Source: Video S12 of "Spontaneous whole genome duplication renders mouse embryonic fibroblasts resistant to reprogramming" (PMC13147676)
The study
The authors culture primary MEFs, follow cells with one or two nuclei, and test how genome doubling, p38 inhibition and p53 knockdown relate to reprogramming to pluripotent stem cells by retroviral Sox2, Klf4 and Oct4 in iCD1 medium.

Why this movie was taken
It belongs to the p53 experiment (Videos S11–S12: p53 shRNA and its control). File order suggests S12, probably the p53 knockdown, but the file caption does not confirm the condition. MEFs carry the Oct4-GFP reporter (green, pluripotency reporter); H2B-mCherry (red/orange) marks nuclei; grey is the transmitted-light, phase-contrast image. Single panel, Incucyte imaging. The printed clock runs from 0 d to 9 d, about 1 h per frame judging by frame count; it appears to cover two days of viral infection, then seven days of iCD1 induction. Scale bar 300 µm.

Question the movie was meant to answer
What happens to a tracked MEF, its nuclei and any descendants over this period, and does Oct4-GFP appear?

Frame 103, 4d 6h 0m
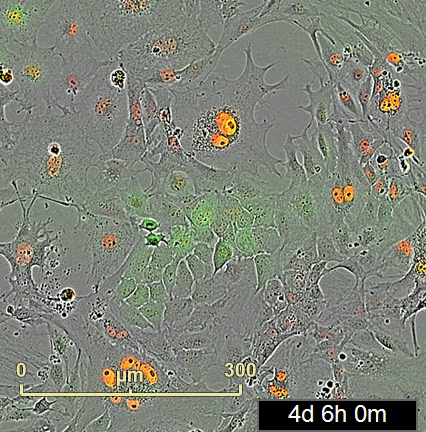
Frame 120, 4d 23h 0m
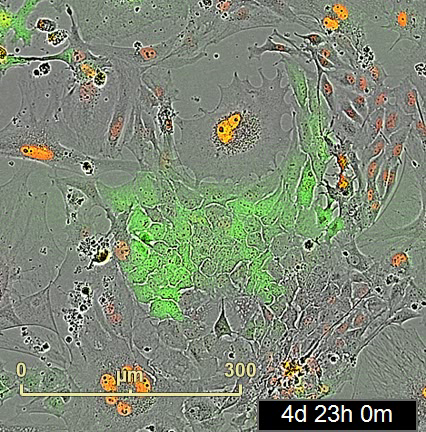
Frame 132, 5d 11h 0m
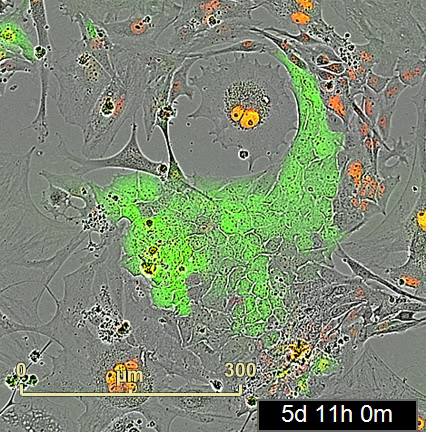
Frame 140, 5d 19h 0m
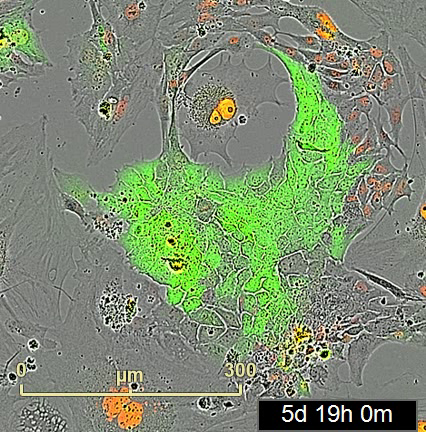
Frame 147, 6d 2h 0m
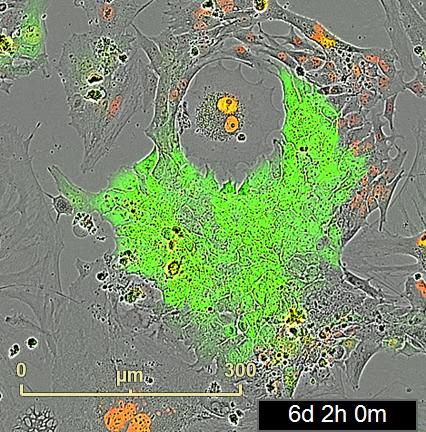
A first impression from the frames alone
The nuclear pair seems to orbit the granule cloud in one persistent direction for more than three days. Seen in frames: in sampled frames the nuclei sit at the edge of a compact granule disc, and their side changes in order: left/below (3d 8h), below (3d 14h), right (3d 20h to 4d 8h), above (4d 15h to 4d 21h), upper left (4d 23h), left (5d 3h), left-below (5d 9h), below (5d 11h), right (5d 21h to 6d 2h), upper right (6d 4h), left (6d 10h), below (6d 16h to 19h). This is one rotational sense on screen, with a first turn of about two days and a faster second turn. The earlier notes report only nuclei shuffling or rotating about each other. Established knowledge: round, spread fibroblasts can develop chiral, swirling actin, and nuclei can be turned by dynein and actin flow. Inference: the isolated, disc-shaped giant may hold a long-lived chiral cytoplasmic rotation. Sampling every few hours makes the angle unwrapping uncertain, especially between 6d 4h and 6d 10h.

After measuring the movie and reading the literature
Paired nuclei keep turning one way for days
In a giant mouse fibroblast with two nuclei, the nuclear pair turned counterclockwise on screen about twice in just over three days, and two other two-nucleus cells, both in one companion movie, also made about two turns that way; three further tracked cells did not keep turning.

What could not be tested comes first. There are no actin, centrosome or inhibitor data, the camera's viewing side is unknown, cells were picked by eye, and polarity was not measured in the cells of the companion movie. Mechanism and handedness are therefore inference.

The first reader saw a nuclear pair move round a granule disc in sparse frames and doubted the unwrapping. Hourly frames remove most of that doubt: the nuclei pass below, right, above, left and round again, counterclockwise on screen, until the cell rounds up and vanishes. Against the centre of the nucleus-granule complex the net is +836 degrees over f79-166, with 67 forward and 20 backward steps; sign-flip and block tests disfavour an unbiased walk. Debris spoils the opening frames; the cleaner f86-166 still gives 1.9 turns. The line joining the nuclei, which ignores the granules, turns +818 degrees, so the cloud is not just sliding round still nuclei. Evidence that the granules co-rotate is weak: a small texture signal at f100-127, none at f128-150, and none tied to nuclear steps without masking.

The cell is also not a still disc. It crawls inside a hole in the sheet, and the bare side circles too: +741 degrees, matching the nuclear direction (offset -9 degrees, R 0.84 against at most 0.76 for time-rolled controls; closer at one setting), with no clear leader. The orbit is thus also a turning of the front-rear axis. The speed-up is mostly one burst as the cell retracts at f152-157.

Across movies, 3 of 6 usable binucleate tracks made about two turns. Two are in MOESM13, probably the control shRNA: +863 and +743 degrees, one seen turning nearly on the spot. The first later reverses by 104 degrees. The other three did not keep turning: +4 degrees in a non-round pair of the main movie, +143 then a stall, and an early, possibly aliased rise followed by a flat stretch and a fall in MOESM7. Enclosure in the colony and p53 loss thus seem unnecessary, but three agreeing cells cannot establish a handed bias.

Best explanation: rotation of the central cytoplasm, coupled to polarity in the main cell, with whole-cell turning a close rival. Human fibroblasts on round islands swirl counterclockwise and carry their nuclei (PMC6432717); Caco-2 nuclei turn with cytoplasm. What remains new is duration, two nuclei, no micropattern and the polarity match. The searched text, Fig. 4 and supplement text do not report it. Next: blind scoring of round mono- and binucleate MEFs with known orientation, then LifeAct with formin, myosin or dynein inhibition.

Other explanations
1) Whole-cell turning: the cell crawls round its enclosure and nuclei lie on the retracted side; about 0.4 as main driver of the main cell's orbit. FOR: bare-substrate direction matches nuclear direction (68 frames, mean offset -9 deg, R 0.84 vs at most 0.76 for time-rolled controls) and itself makes +741 deg; this holds at four settings, with a thin margin at one (0.81 vs 0.78, 30 frames); texture maps agree. No lag clearly leads. AGAINST as a general account: cell B turns nearly on the spot; but bare area and displacement were not measured for A and B, so the rival is not formally tested there. A swirl that also turns polarity would fit both. 2) Granule cloud moving round still nuclei: unlikely, since the pair axis turns +818 deg and the nucleolus turns by eye. 3) Random walk: disfavoured for the main cell and cell B (58 vs 9 steps); cell A was not block-tested and is more mixed (78 vs 48). 4) Unwrapping error: disfavoured; no step above 45 deg in the long MOESM13 runs and continuous frames in the main movie; not excluded for the MOESM7 small pair. 5) Dynein-driven nuclear rotation: cannot be separated.

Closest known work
Nearest, opened by passages: PMC6432717, human foreskin fibroblasts on 1800 um2 round islands; actin swirls CCW and nuclei rotate with it. Same: fibroblast, CCW, nucleus carried. Differs: human, micropatterned, swirl ends in linear fibres; no binucleate case in passages read. Opened by passages: PMC12387757, isolated round Caco-2 cells; nucleus and cytoplasm rotate clockwise seen from above, actomyosin-driven; it cites CCW nuclear rotation in HFF and, from the base, in zebrafish melanophores. Differs: epithelial; migrating cells excluded. Abstract only: PMC10942803, C2C12 myoblasts CCW on ring patterns. Left as new: binucleate mouse fibroblasts without a micropattern, about two turns over days, and the match of nuclear angle to cell polarity in one cell. Two searches for binucleate or syncytial nuclear orbiting found nothing relevant.

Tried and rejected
First segmentation crashed and a later one let a debris strand bias the cloud centroid; a larger opening fixed most frames. Debris-bead tracking as a surface marker was unreliable and dropped. Unmasked granule correlation was noisy and did not follow nuclear steps (r=0.01); the masked version supports rotation only at f100-127, weakly. The MOESM9 track lost its cell and is not counted. My earlier wording that the MOESM7 small pair 'mostly oscillated' was wrong: it rose early, stayed flat and fell late.

